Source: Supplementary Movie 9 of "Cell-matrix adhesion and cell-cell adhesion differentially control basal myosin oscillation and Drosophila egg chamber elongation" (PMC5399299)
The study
The authors image non-muscle myosin II (MyoII) at the basal side of the follicle cells that surround the Drosophila egg chamber, and test how cell-matrix and cell-cell adhesion act on it. They also bring into flies an optogenetic tool, LARIAT, designed to trap GFP-tagged proteins under blue light.

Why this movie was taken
It is a test of the tool in living tissue, with its controls. Dissected egg chambers are filmed live by confocal microscopy near the basal surface. Greyscale is MyoII-GFP (GFP-tagged myosin regulatory light chain). Four panels, left to right, as labelled: Control (wild type); CIB1-MP (one LARIAT component, the multimeric part); CRY2-VHH (the other component, light-sensitive, carrying a GFP binder); LARIAT (both components together). The 488 nm laser both images GFP and delivers the pulsed blue light. One frame every 30 s; printed clock from 0' to 20'. Scale bar 5 µm.

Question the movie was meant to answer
How does the MyoII-GFP signal behave over time under pulsed blue light in each of the four conditions?

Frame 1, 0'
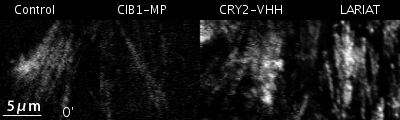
At the basal side of the follicle epithelium, facing the basement membrane that encloses the egg chamber, parallel actin bundles are anchored to the matrix through integrin adhesions. MyoII pulls on these bundles. In stage 9-10 chambers, other work shows basal MyoII building up and dispersing every several minutes under Rho-ROCK control, asynchronously between cells; this contractility helps the egg elongate.

The experiment asks whether light can trap this motor. Blue light makes CRY2 self-associate and bind CIB1. With CRY2-VHH holding MyoII-GFP through its GFP binder, and CIB1-MP supplying a multimeric scaffold, both together should crosslink myosin into clusters. Either component alone tests for side effects, although CRY2-VHH could still oligomerise weakly.

At 0', MyoII is still on the basal network in every condition. The control cell has a dense patch grading into fine, roughly aligned fibres; CIB1-MP tissue has only faint, thin strands, probably a low phase of the cycle; CRY2-VHH tissue has a strong, ragged patch; and LARIAT tissue has bright, parallel, fibre-like streaks, not obviously collapsed into discrete clusters. A single frame cannot separate cycle phase from expression level, so each condition is best judged against its own later behaviour.

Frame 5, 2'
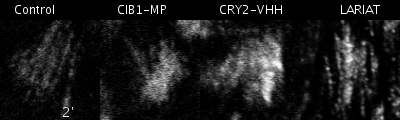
The basal myosin cycle is running in the controls, whereas the LARIAT tissue keeps its streaks in place. In the CIB1-MP cell, MyoII starts to accumulate by 1' where two thin strands converge, then spreads along and between them into a broad patch by 2'; a second patch appears near the panel's edge. Existing strands stay visible as it builds, so this is probably ROCK-driven assembly of minifilaments on actin already there, not a focus shift. This supports the earlier guess of a low phase and shows that CIB1-MP alone does not block recruitment.

The control cell is in the opposite phase: its dense patch disperses over the two minutes, about half of it within the first, leaving fine fibres. In CRY2-VHH tissue MyoII loads by about half again in the main patch while another patch fades, so myosin still redistributes.

Under LARIAT the same streaks persist, becoming slightly narrower and more beaded. The whole LARIAT field dims by about a quarter in the single step to 1', so that loss is probably optical and not release. The persistence fits crosslinking that slows exchange, but two minutes cannot exclude a cell in a sustained high phase.

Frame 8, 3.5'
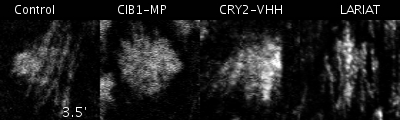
Basal MyoII recruitment is now spreading across a whole cell in CIB1-MP tissue and restarting in the control. In the CIB1-MP cell, MyoII fills the gap between the original strands by 3' and forms a fairly even plaque by 3.5'. The plaque grows in area more than in peak brightness, so activation is probably spreading to unoccupied actin rather than existing myosin bunching up. Dark margins, probably near cell borders, still separate it from neighbouring patches, one of which brightens in the same interval; each cell seems to run its own cycle.

In the control, a compact patch builds at one side of the cell from about 2.5', while the fine fibres elsewhere stay in place. Recruitment can therefore restart locally within minutes of dispersal. In CRY2-VHH tissue the side patch thins into oblique fibres as the main patch persists, so redistribution continues.

LARIAT streaks keep their positions with only small changes in beading. This strengthens the case for slowed exchange, though a full cycle has yet to pass.

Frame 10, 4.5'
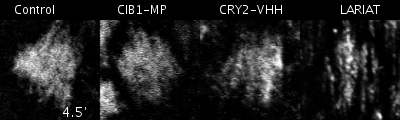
The control cell is entering a full high phase: MyoII recruitment that began at one side crosses the basal surface within a minute. At 4' MyoII thickens along and between the fibres beside the patch, and by 4.5' a nearly continuous plaque reaches the far side. The original patch stays bright meanwhile, so net recruitment, probably through spreading Rho-ROCK activity, explains this better than existing myosin sliding across. This cell was emptiest near 2-2.5' and has refilled by 4.5', so the imaging light alone does not stop the cycle.

The CIB1-MP plaque has stopped growing and dims slightly, perhaps at its peak, while a neighbour brightens, again out of step. In CRY2-VHH tissue, MyoII thins across the patch and its oblique fibres, suggesting early disassembly, though one edge remains dense.

LARIAT streaks hold their positions through this swing. A compact spot sharpens beside them at 4', where a faint signal lay before, and persists; it may be a myosin cluster, but a GFP-bearing vesicle is also possible.

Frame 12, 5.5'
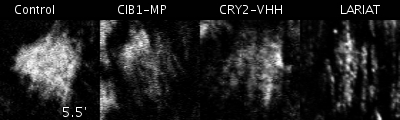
The CIB1-MP cell switches from assembly to disassembly, while the control cell nears its peak. In the CIB1-MP cell, MyoII starts to thin through the middle and one side of the plaque by 5'. By 5.5' thin strands remain there, resembling those present before the build-up. MyoII probably leaves as phosphatase activity overtakes ROCK, in line with other work in which myosin phosphatase gathers on the medial myosin about a minute after it (PMC5865161). The opposite corner holds on and even brightens, so loss is regional; bleaching or a uniform focus drift would not do this. Local contraction could be concentrating myosin there, or ROCK activity may persist. Having risen and largely fallen within about five minutes, this cell shows that CIB1-MP alone blocks neither recruitment nor release.

Control MyoII becomes denser and more even, with little further spread. CRY2-VHH tissue keeps losing MyoII slowly except along its dense edge, beside which a small new spot appears.

LARIAT streaks stay in register, but diffuse MyoII between the central mass and the next streak starts to clear by 5.5'. The compact spot barely moves, slightly favouring an anchored cluster over a trafficking vesicle.

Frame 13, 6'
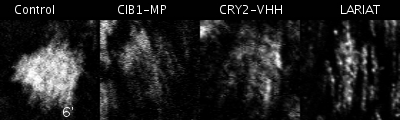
The CIB1-MP cell continues into its low phase as MyoII release reaches the corner that had held out. That corner loses much of its density by 6', leaving thin, oblique strands, so its late brightening was a delay in disassembly and not a lasting local contraction. The lower neighbour also dims while the upper one stays fairly bright, which argues against a simple focus loss, although one 30 s step cannot exclude some.

The control cell reaches the peak of its first high phase, with MyoII slightly denser across most of the plaque. The whole plaque is displaced by about 1.3 µm in this one step while keeping its outline and internal pattern. That is the cell or the whole egg chamber being shifted, perhaps by muscle movement or the stage, and not MyoII redistributing or the network contracting.

In CRY2-VHH tissue, MyoII remains thin apart from the dense edge, and a neighbouring cell's patch brightens, so cells there still differ in phase. LARIAT streaks and the compact spot again hold position, with no new recruitment between them.

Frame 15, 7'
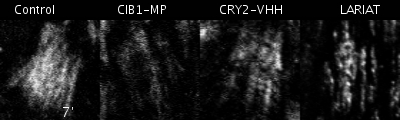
The control cell passes from its high phase into disassembly: its MyoII plaque is still dense at 6.5' but thins by 7', resolving into oblique parallel fibres, first along one flank. MyoII is probably leaving the spaces between actin bundles sooner than the bundles themselves, leaving the aligned network exposed. Meanwhile MyoII rises along fibres beyond the upper margin as the main plaque loses signal, so late recruitment is probably spreading to that end while release starts elsewhere.

The CIB1-MP cell is near its low phase again, with MyoII mostly on two thin, converging strands much like those at the start, suggesting that the bundles outlast a round of myosin loading. The last drop is not purely release: in the step to 6.5' this cell and both visible neighbours dim together by almost half, so a focus or brightness change probably adds to it.

In CRY2-VHH tissue, the slow loss has paused, with slight refilling in the upper part of the patch. LARIAT streaks and the compact spot persist, while diffuse MyoII between the central mass and the next streak keeps clearing, so the streaks stand more separate.

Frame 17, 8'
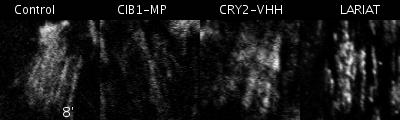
Release and recruitment now run side by side at the control cell's basal surface. MyoII drains from the main plaque, leaving separate parallel fibres by 8', while it builds into a compact, dense patch at the upper end. That patch grows over both 30 s steps, confirming new recruitment there. Rho-ROCK activity has probably moved to that end, although the patch could belong to an adjoining cell.

The CIB1-MP cell stays in its low phase on thin strands as a neighbour's patch builds steadily. Recruitment there shows that basal MyoII is still in focus, so the low phase is real. In CRY2-VHH tissue, MyoII fills in beside the dense edge and thickens on the fibres below while an adjacent cell's patch fades, so exchange continues.

The main LARIAT streaks remain in place. At the panel's margin, however, a patch becomes broader and more diffuse, hinting that some MyoII outside the streaks may still be recruited. A small spot beside the outermost streak moves a few tenths of a micrometre toward it, so small MyoII clusters, or GFP-bearing vesicles, can still move where the streaks cannot.

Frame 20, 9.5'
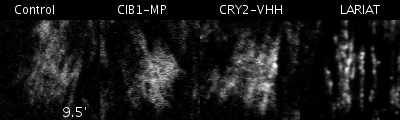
The CIB1-MP cell starts a second round of MyoII recruitment, so its basal oscillator survives this component and the blue light. MyoII begins thickening along and between the old strands at 8.5', bridges them into a plaque by 9', and spreads toward the lower end and opposite flank by 9.5'. Onsets near 1' and 8.5' give a cycle of roughly 7-8 minutes, close to the 6.6 minutes reported for control follicle cells (PMC4759631). Assembly again takes about a minute along similar strands, as expected if a ROCK pulse reloads lasting actin tracks. The upper neighbour fades meanwhile, staying out of step.

In CRY2-VHH tissue, MyoII fills the gaps between fibres and extends sideways into a nearly continuous plaque, so this component alone does not lock myosin in place. The control cell's upper patch disperses, leaving moderate MyoII across its base.

LARIAT streaks have now held for longer than one CIB1-MP cycle, making a prolonged high phase less likely than trapping. The compact spot, however, has slid almost 1 µm since 6' to the tip of the central streak. The field dims abruptly as a whole at 9.5', which looks optical. The marginal patch has not kept growing, which weakens the hint of recruitment there.

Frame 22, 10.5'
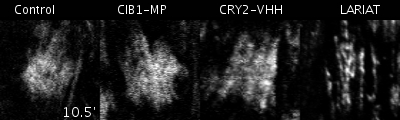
The control cell starts a second round of MyoII recruitment, as the CIB1-MP cell did about a minute earlier. MyoII first thickens along one lower flank at 10', then fills the lower half as a dense plaque by 10.5', while the upper patch keeps thinning. Successive onsets near 2.5' and 10' give a period of roughly 7-8 minutes, close to the CIB1-MP estimate, so this component probably leaves the timing of the oscillator largely intact, though one cell of each is thin evidence.

In the CIB1-MP cell, MyoII spreads over the remaining flank and up the old strand until most of the base is covered. Its lower neighbour also begins to load, so adjacent cycles can overlap. In CRY2-VHH tissue the plaque becomes more even, with MyoII filling between fibres, a sign that this cell is near its high phase.

LARIAT streaks keep their spacing through both refills, with only minor reshaping of beads, as expected if crosslinked MyoII stays on the bundles.

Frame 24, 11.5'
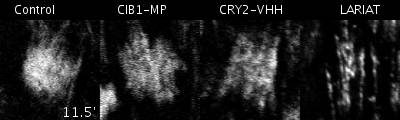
The control cell climbs into its second high phase while the CIB1-MP cell levels off. In the control, MyoII first thickens along the lower flank at 11', then fills the sparse centre and upper part, so by 11.5' one dense, rounded plaque covers the base. It brightens without drawing in noticeably, which favours continued minifilament loading over local compaction.

In the CIB1-MP cell, MyoII thins on the flank that loaded strongly earlier while the opposite flank fills in, evening out the plaque. Rho-ROCK activity has probably shifted across the cell, with early release starting behind it. Its lower neighbour loads strongly over the same minute, so neither bleaching nor general focus loss explains the thinning.

In CRY2-VHH tissue, the plaque is at its peak: MyoII there stays steady while it fades from the sideways extension, and an adjacent cell's patch fills out. LARIAT streaks stay in place, but one bead on the central streak is now about 2.5 times as bright as the streak's average, up from about 1.6 at 7'. MyoII is probably being gathered into a cluster on the streak instead of leaving it.

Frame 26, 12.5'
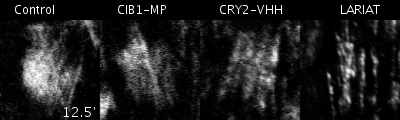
The CIB1-MP cell begins its second round of MyoII release. MyoII thins strongly by 12' on the flank that loaded first, then through the lower half by 12.5', exposing an oblique strand while the upper corner, filled late, stays dense and even brightens slightly. Release thus follows the order of loading, as expected if inhibition trails the activating wave across the cell. The local gain argues against bleaching or focus loss alone, although the lower neighbour dims too. Release again leaves one corner for last; its start near 5' and again near 12' fits the 7-8 minute period from the onsets, so this component spares both halves of the cycle.

The control cell is around its peak. MyoII stays dense on one flank but thins a little on the other by 12.5', uncovering a fibre, while it builds at the upper end. This resembles the first cycle's sequence, so Rho-ROCK activity may again be shifting that way, though an adjoining cell could contribute.

In CRY2-VHH tissue, MyoII clears between fibres but stays along the dense edge, a second slow release. LARIAT streaks show no clear change.

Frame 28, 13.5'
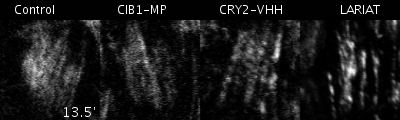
The control cell moves quickly into its second release phase. MyoII leaves the plaque's margins and lower part first, by 13', while a core on the loaded flank stays dense. By 13.5' that core has lost more than half of its gain but is still partly loaded, and oblique parallel fibres show elsewhere, so the aligned bundles probably survive this unloading as well. Release starts about 6 minutes after the first one near 7', roughly matching the onset-based period. MyoII at the upper end thins as well, so the shift of activity there suggested at 12.5' did not develop.

In the CIB1-MP cell, MyoII now leaves the last dense corner, returning it toward thin strands. The lower neighbour keeps fading, but MyoII builds modestly in the upper one, which argues against bleaching or focus loss alone. CRY2-VHH tissue keeps its dense edge while MyoII thins elsewhere and in a neighbour.

LARIAT streaks hold their positions while the central bead keeps growing, to a cluster about 1 by 2 µm and three times as bright as the streak's average. A faint, diffuse signal beside the streaks becomes clearer, possibly a neighbouring cell in which MyoII is less fully trapped.

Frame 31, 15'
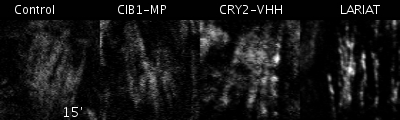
The control cell completes its second release while CRY2-VHH tissue starts to reload. Control MyoII drains from the last dense flank by about 14.5', leaving faint, oblique parallel fibres by 15'. MyoII brightens in what is probably an adjoining cell at the lower corner from 14', so bleaching alone does not explain the loss.

In CRY2-VHH tissue, MyoII is lowest near 14' and then refills, mainly in the upper part of the main patch by 15', while a neighbour loads strongly from 14'. The previous refill started from a low near 6.5-7', so the interval is about 7 minutes and CRY2-VHH alone probably leaves the oscillator running. The dense edge, long persistent, shortens to a compact spot, so its MyoII is not permanently locked either.

The CIB1-MP cell bottoms out, then MyoII thickens slightly at 15' where its strands converge, possibly a third onset.

LARIAT streaks keep their positions and spacing, and the central bead stays the brightest structure. The diffuse signal beside them fades at 14.5', but the whole field, streaks included, dims by about a quarter in that same step, so this is more likely optical than release.

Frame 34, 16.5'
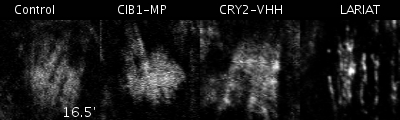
The CIB1-MP cell enters a third full round of MyoII recruitment, confirming the onset suspected at 15'. MyoII thickens along several strands by 15.5', spreads between them and toward the far flank at 16', and forms a nearly continuous plaque by 16.5'. Onsets near 1', 8.5' and 15' keep the period around 7 minutes. The strands' lower ends draw in slightly as they load, perhaps from contraction along the bundles, although fading tips could look similar.

The control cell reloads too: its fibres stay faint at 15.5', then MyoII fills in around them from 16', mainly in the lower half, about 6 minutes after its last onset. In CRY2-VHH tissue, MyoII fills the gaps below the main patch to make an even plaque as the upper neighbour fades, so cells still cycle separately.

LARIAT streaks stay fixed while all three controls load. A tiny new spot near the side streak at 16' could be a cluster or vesicle.

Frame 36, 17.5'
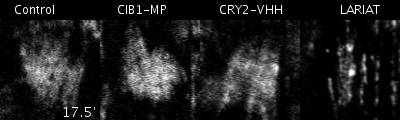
The control cell approaches its third high phase as MyoII closes the gaps between its bundles. Loading is strongest on one flank by 17', then spreads through the centre and upper part, so by 17.5' only a small central gap and part of a dark cleft remain. The lower margin beside that flank thins meanwhile; local contraction may be drawing the network in, but early release there would look similar. A probable neighbour at the upper corner also loads.

In the CIB1-MP cell, MyoII fills the space beside the old strand, making a more even plaque, while its far tip dims by 17.5', perhaps the first release. MyoII also rises along the border with the next cell.

CRY2-VHH tissue is still loading towards its third high phase: MyoII in the plaque rises by about a tenth, although it thins at the upper margin. Its upper neighbour keeps emptying, and the compact spot persists. Earlier peaks near 2.5' and 10.5-11' give this tissue a period of 7-8 minutes.

LARIAT streaks stay fixed. The tiny side spot barely moves, slightly favouring an anchored cluster over a vesicle.

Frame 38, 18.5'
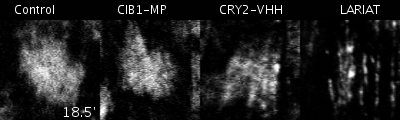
The control cell reaches its third high phase. MyoII closes the central gap by 18' while brightening most on the flank that loaded first, then by 18.5' fills most of the remaining cleft and the lower margin. That margin's thinning at 17.5' was therefore transient, which weakens both contraction and early release as explanations. This full plaque comes about 7 minutes after the one at 11.5', and its brightness argues against bleaching having exhausted the MyoII-GFP signal.

The CIB1-MP cell is around its peak and starting to unload: MyoII thins on the lower and far flanks but strengthens along the old upper strand. Its lower neighbour loads strongly, so general focus loss is unlikely. In CRY2-VHH tissue, the plaque is at its peak: MyoII leaves the side extension, but its mean level in the plaque hardly changes as coarse bundles stand out from the spaces between them. MyoII is therefore concentrating on bundles before any large net release. The compact spot stays bright, perhaps by local retention or weak clustering.

LARIAT streaks hold position and spacing, as expected if trapped MyoII cannot join the cycle.

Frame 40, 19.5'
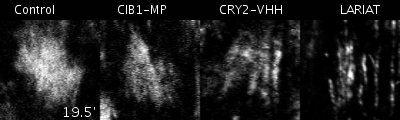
CRY2-VHH and CIB1-MP cells are both in a third release phase. In CRY2-VHH tissue, MyoII clears from between the fibres by 19' and thins further by 19.5', leaving coarse bundles separated by dark gaps. The compact edge spot becomes part of a continuous, bundle-like streak, which favours MyoII retained on a persistent actin bundle over the weak clustering suggested at 18.5'.

In the CIB1-MP cell, MyoII thins first on the far flank, then across the lower half by 19.5', while the upper strand stays loaded. Release starts near 5', 12' and 18.5' again give about 7 minutes. Its lower neighbour stays bright, so bleaching or focus loss is not the main cause.

The control cell holds its peak, with MyoII thinning slightly at the lower margin and extending at the upper flank, perhaps as activity shifts there.

LARIAT streaks change only in bead brightness, so MyoII shows neither release nor refill comparable to the controls.

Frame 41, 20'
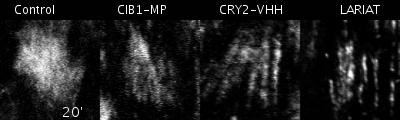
The control cell begins its third release of MyoII. The plaque thins along the lower flank and margin by 20', while the centre stays fairly dense and the upper flank gains by about a tenth, so loss is regional and bleaching alone is a poor explanation. It follows releases near 7' and 13' by about 6-7 minutes. The small gain fits the shift in activity suggested at 19.5', though a single 30 s step is thin evidence.

In the CIB1-MP cell, MyoII drains further from the lower half, leaving fine parallel strands below a still-loaded upper strand. CRY2-VHH tissue keeps its coarse bundles while the plaque as a whole loses more MyoII from between them, so release is still under way.

LARIAT streaks remain in place after roughly three control cycles, with much of the central streak's MyoII in a few bright clusters. Light-induced crosslinking probably holds MyoII on the bundles and blocks its exchange, but without a pre-light baseline or a measure of tension, the movie cannot show whether this myosin still pulls.

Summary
Follicle cells load MyoII onto parallel basal actin bundles and then release it, a cycle that other work attributes to pulses of ROCK and myosin phosphatase, with Rho1 steady (PMC5865161), and links to egg elongation. The control cell is emptiest near 2-2.5', peaks near 6', 12' and 19.5', and begins release near 7', 13' and 20'. The CIB1-MP cell loads from about 1', 8.5' and 15' and releases from 5', 12' and 18.5'. Both cycle every 6-8 minutes, near the 6.6 minutes reported for control follicle cells (PMC4759631). CRY2-VHH tissue cycles too, with peaks near 2.5', 10.5-11' and 17.5-18' and lows near 6.5' and 14', but it falls only to about half of its peak. Loading spreads over about a minute and clears regionally; in CIB1-MP the flank that loads first also empties first. Neighbours often differ in phase. LARIAT tissue shows no such cycle. Its outer streaks stay in place for 20 minutes, diffuse MyoII beside the central streak clears mainly between 5' and 8', and from about 7.5' one bead grows into a cluster about 1 by 1.5-2 µm. Much of the field's overall dimming comes in three abrupt, field-wide steps (1', 9.5', 14.5') that look optical. CRY2-CIB1 crosslinking probably prevents MyoII from exchanging normally.

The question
Under pulsed blue light, MyoII-GFP keeps oscillating in the control, CIB1-MP and CRY2-VHH cells, the last with smaller amplitude, whereas with LARIAT it stops cycling, stays on fixed streaks and gathers into beads. The movie answers this clearly for the cells shown. Trapping as the mechanism is only partly supported, because there is no pre-light baseline, dark recovery or replicate, and expression may differ. Several panels also jump by about a micrometre between frames, so apparent shifts of a plaque are not evidence of contraction. Force was not measured.

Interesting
First, MyoII reloads along similar strands after release, notably in CIB1-MP cells. Actin bundles may persist as tracks while motor loading cycles, although other work finds that basal F-actin pulsates as well (PMC4759631) and that MyoII still oscillates when it cannot load onto actin (PMC5865161). I am fairly confident of the recurrence, less of the cause; two-colour imaging of actin and MyoII would test it.

Second, LARIAT-bound MyoII concentrates locally within the central streak, to about three times that streak's average, but separate streaks do not merge. A compact spot also slides almost 1 µm to a streak's tip, and a smaller spot joins the outermost streak. Anchored bundles may limit how far crosslinked myosin can gather while loose clusters can still move. The pattern is clear, but the explanation is a guess. Mild actin depolymerisation or integrin loss during illumination should let the streaks coalesce if anchorage restrains them; photobleaching recovery would measure exchange.

Third, CRY2-VHH tissue keeps cycling but releases less completely, retains MyoII along one edge for many minutes and shows coarse bundles late. Weak CRY2 self-association could slow release, although S2 cells expressing CRY2 alone showed no clusters (PMC6406598), and a naturally persistent bundle or cell-to-cell variation fits too. My confidence is low. Comparing many cells with a light-insensitive CRY2-VHH, and imaging MyoII-GFP at different blue-light doses, would separate these.

